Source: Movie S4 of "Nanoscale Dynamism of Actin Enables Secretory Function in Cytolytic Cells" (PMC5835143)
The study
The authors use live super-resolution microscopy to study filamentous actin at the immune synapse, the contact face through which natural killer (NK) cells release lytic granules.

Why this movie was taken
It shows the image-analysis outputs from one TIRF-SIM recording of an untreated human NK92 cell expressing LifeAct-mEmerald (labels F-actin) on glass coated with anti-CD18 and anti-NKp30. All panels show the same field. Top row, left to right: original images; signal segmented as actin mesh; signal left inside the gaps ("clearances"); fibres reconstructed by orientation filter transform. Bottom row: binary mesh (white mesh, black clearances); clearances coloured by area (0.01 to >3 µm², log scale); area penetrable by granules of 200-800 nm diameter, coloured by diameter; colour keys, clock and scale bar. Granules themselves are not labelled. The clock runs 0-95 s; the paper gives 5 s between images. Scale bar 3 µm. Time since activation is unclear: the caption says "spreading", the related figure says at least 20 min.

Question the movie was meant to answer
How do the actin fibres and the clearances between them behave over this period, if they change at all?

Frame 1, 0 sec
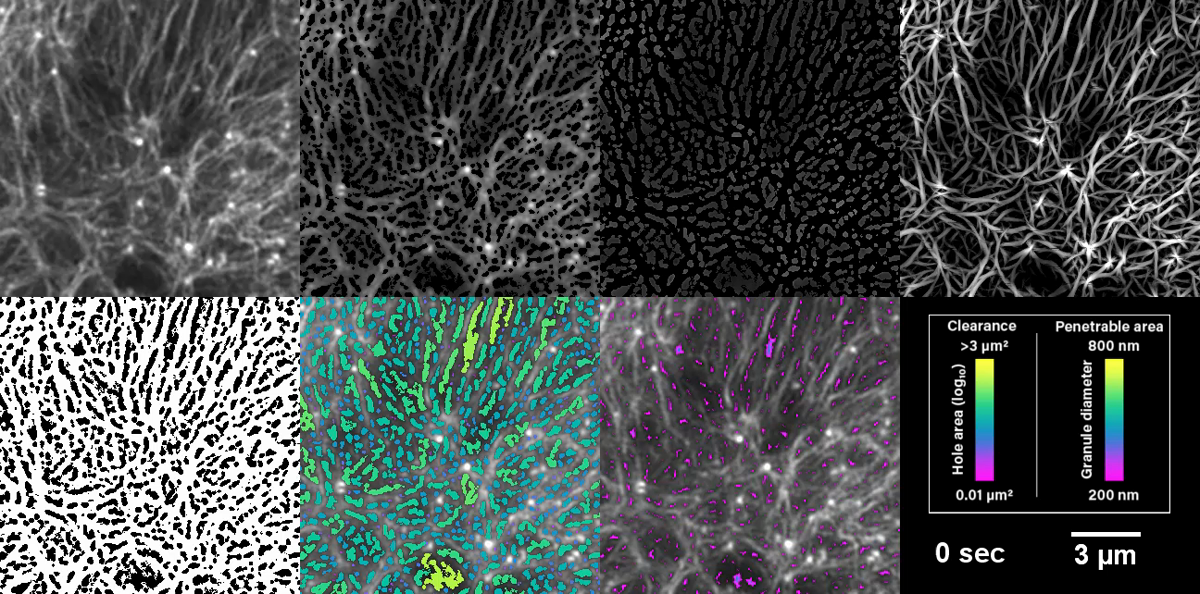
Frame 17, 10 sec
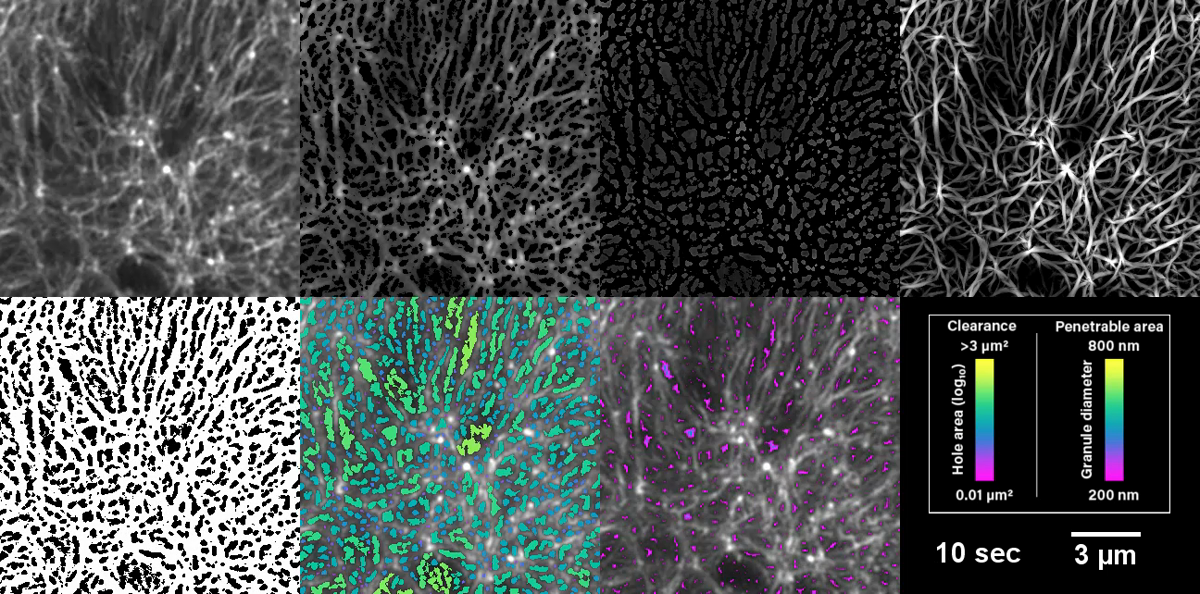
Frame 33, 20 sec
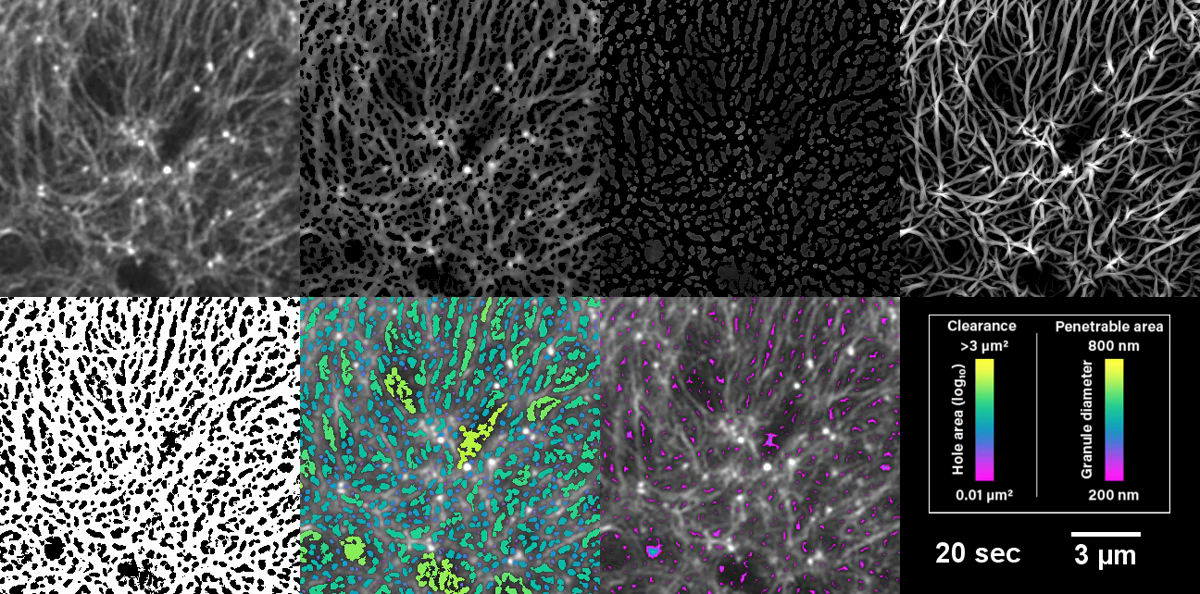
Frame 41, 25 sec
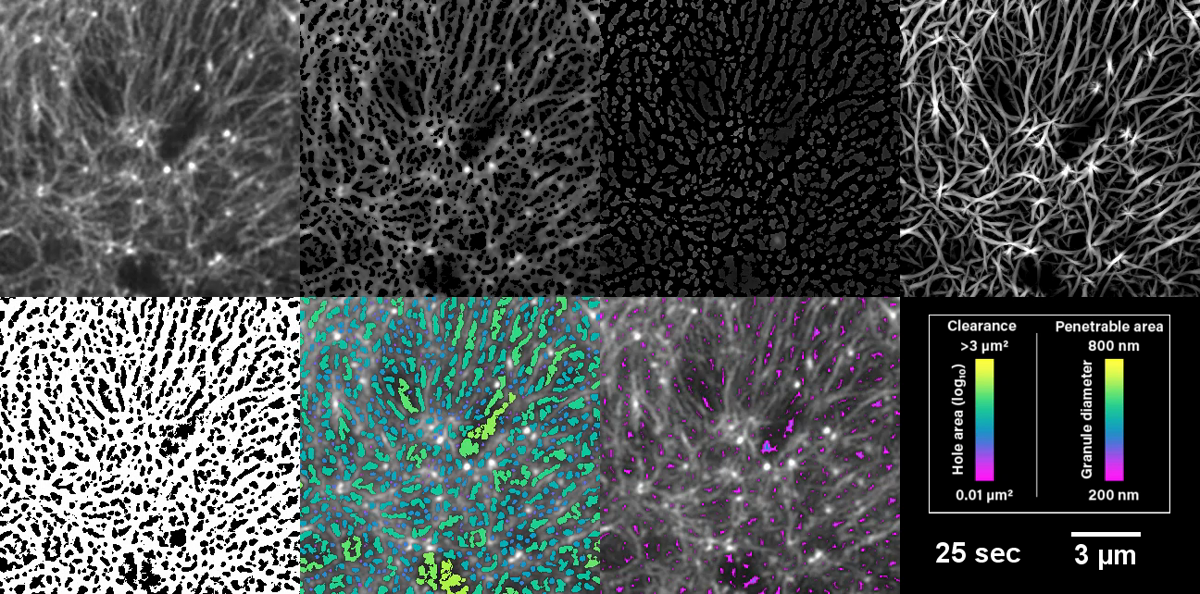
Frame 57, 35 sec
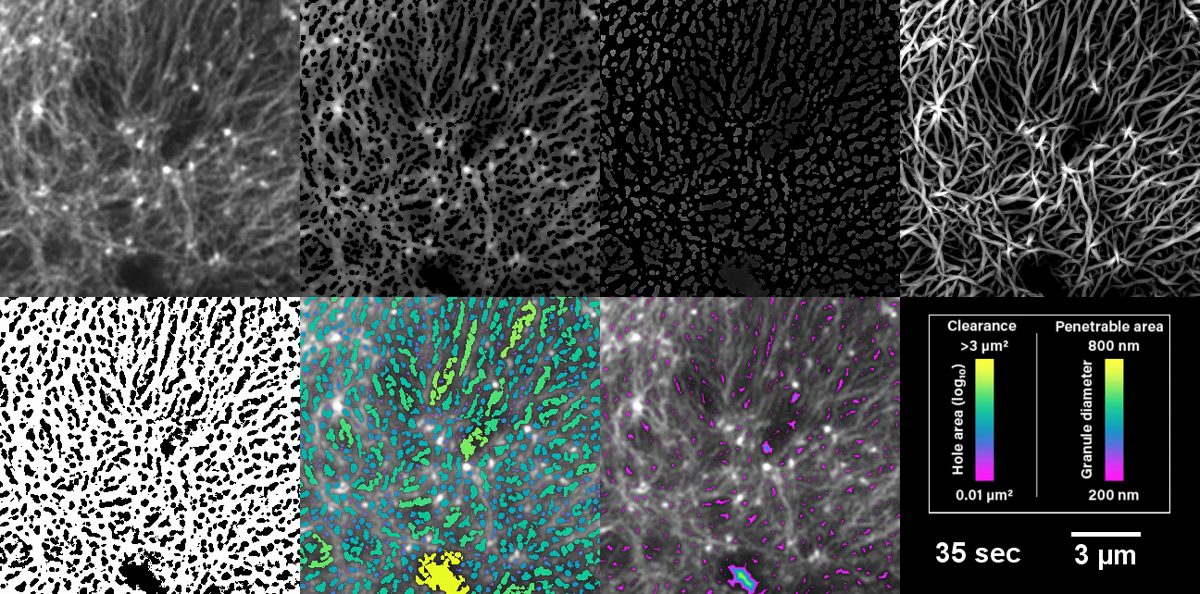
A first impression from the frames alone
Several stationary foci, not just one node, frame the durable cleft. The notes single out the central node. Across the sheets, a focus on the right rim also keeps its place from 0 to 95 s, becoming a close pair, and the left-rim focus stays recognisable from 0 s to about 80 s before weakening. The cleft lies between these three points while the fibres around them change repeatedly. Together they could act as a frame of anchors, perhaps adhesion- or membrane-linked, that decides where a lasting actin-poor passage can exist. The frames show co-location and persistence; the anchoring role is inferred. A few foci could also border a gap by chance.

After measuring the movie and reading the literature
Stable actin dots near one lasting gap
In one NK cell, several bright actin dots stay in place around one lasting dark gap, but 10 of the cell's 15 lasting gaps had no such long-lived dot close by over the same 95 seconds, and this gap outlived the dot at its tip, so there is no good evidence that the dots hold gaps open.

Natural killer cells release granules through an actin mesh. In this recording one dark cleft lasts while nearby fibres change, and the first reader proposed that several stationary foci frame it like anchors. The decisive test, removing single foci with adhesion and membrane labels, cannot be run on these movies. CK666 did not serve instead, because my count shows no clear foci loss in that cell.

The stationary foci are real. With held frames removed and little drift, node, left focus and right focus were each tracked in 20 of 20 images and moved at most 0.22 um. The left one weakens but survives. "Bordering" is generous: only the node is near the edge (0.37-0.65 um); left and right lie about 0.8-1.5 um away. An unmentioned upper-tip focus is closest.

Movie S6 shows the same cell for 180 s. The upper-tip focus ends at about 100 s while the cleft persists to 180 s. This is one loss event, of one post; the node never leaves.

Across this one cell, long-lived foci are not significantly closer to durable gaps than shorter-lived foci (within 1 um: 5 observed, 4.18 expected, p=0.41); five planted foci were detected, three were not. Over 95 s, 10 of 15 durable gaps had no long-lived focus within 1.2 um and this cleft alone had three. Gap lifetime follows size and depth, with no link to long-lived foci once size is controlled.

Several results lean the other way. At 1.5 um p=0.034, not stable to the lifetime cut-off; random placement of the cleft gives three foci with P=0.028, though it was chosen for them. Over 180 s, 11 of 17 gaps had a long-lived focus nearby. Gaps with one survived somewhat more often at all three starts (6/8 vs 13/31, 10/17 vs 11/22, 23/39 vs 8/19), without control for size. In one S7 cell, long-lived foci were enriched within 0.6 um of holes (13 vs 7.1, p=0.014), not at 1 or 1.5 um. A small effect is thus not excluded.

The paper already reports nearly immobile nodes at fibre crossings, without preferential location, 3.06% outlasting the recording; it does not test them against durable gaps. It warns that membrane unevenness can mimic actin loss, a plausible but untested cause here.

Conclusion: persistence is seen, rim geometry is partly right, anchoring is unsupported. What remains beyond the paper is a description of one cleft in one cell.

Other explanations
A. Foci anchor and preserve gaps: about 10%. For: stable foci beside this one cleft and hints (a)-(e) above. Against: 10 of 15 gaps without one over 95 s, no partial correlation with lifetime, cleft outlives its tip focus by about 80 s. The node itself never disappears, so it could still matter.

B. Durable dim areas reflect lifted membrane or an organelle above the cortex, and foci mark nearby close contact: about 50% as the cause of gap durability (compatible with the best explanation). For: the paper warns that uneven membrane topography can mimic actin depletion and shows interference reflection images. Against: no such channel for this cell, and fibres cross the surrounding area in TIRF; the paper's warning concerned techniques of high Z resolution and early contact. Untested.

C. Apparent stability is successive unrelated puncta: about 3%. Against: tracks without a missed image at 5 s, at most 0.22 um displacement. Turnover faster than 5 s at a fixed site cannot be excluded.

D. Imaging artefact: about 2%. Drift about 1 px or less, saturation at most 0.43%, repeated frames removed.

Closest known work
Nearest: PMC5835143 (source, opened in passages and figures): same cell; foci already reported as nearly immobile, sometimes long-lived nodes at fibre crossings. Left as new: only that this one durable cleft has three long-lived foci within 1.2 um, a description without demonstrated meaning.

PMC6405992 (opened, passages): mast cells (RBL), Arp2/3-dependent asters and vortices; an approximately 1-um actin opening stable through activation. Same: durable opening. Differs: no stable foci framing it in the passages read.

PMC5316839 (opened, passages): HeLa actin stars and asters with Arp2/3 centres; tighter membrane anchoring of asters suggested. Same: star geometry. Differs: no gap framing; Arp2/3 dwell about 20 s.

PMC6917489 (opened, passages): B-cell Arp2/3 foci among filaments; most last under 5 s.

Search openings only, not read: PMC4355629 (WASP-dependent T-cell foci), PMC3172191 and PMC3172219 (NK granules and cortical actin at the synapse).

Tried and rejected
Anchor frame: not supported by edge-matched label permutation with planted positives or by gap lifetime with area controlled. Measurements against my reading are listed (a)-(e) in the best explanation.

CK666 as a foci-removal test: rejected. My first count was mostly noise. A stricter one gave 38-127 foci before and mostly 55-124 during the drug, then up to 370 after washout, so foci loss is not shown in this cell by my count although the paper reports it. The persistence of 22 of 23 holes therefore decides nothing.

S5 control and S6 as independent repeats: rejected; same cell by eye, S4 field matches S6 with template correlation 0.84 at scale 1.02.

First gap maps included a strip of a neighbouring cell (two false gaps); excluded in checks.

S7 enrichment at 0.6 um: a lead only; one cell, not region-matched, and near-hole long foci are less round (0.56 vs 0.70), so some may be strands between holes.

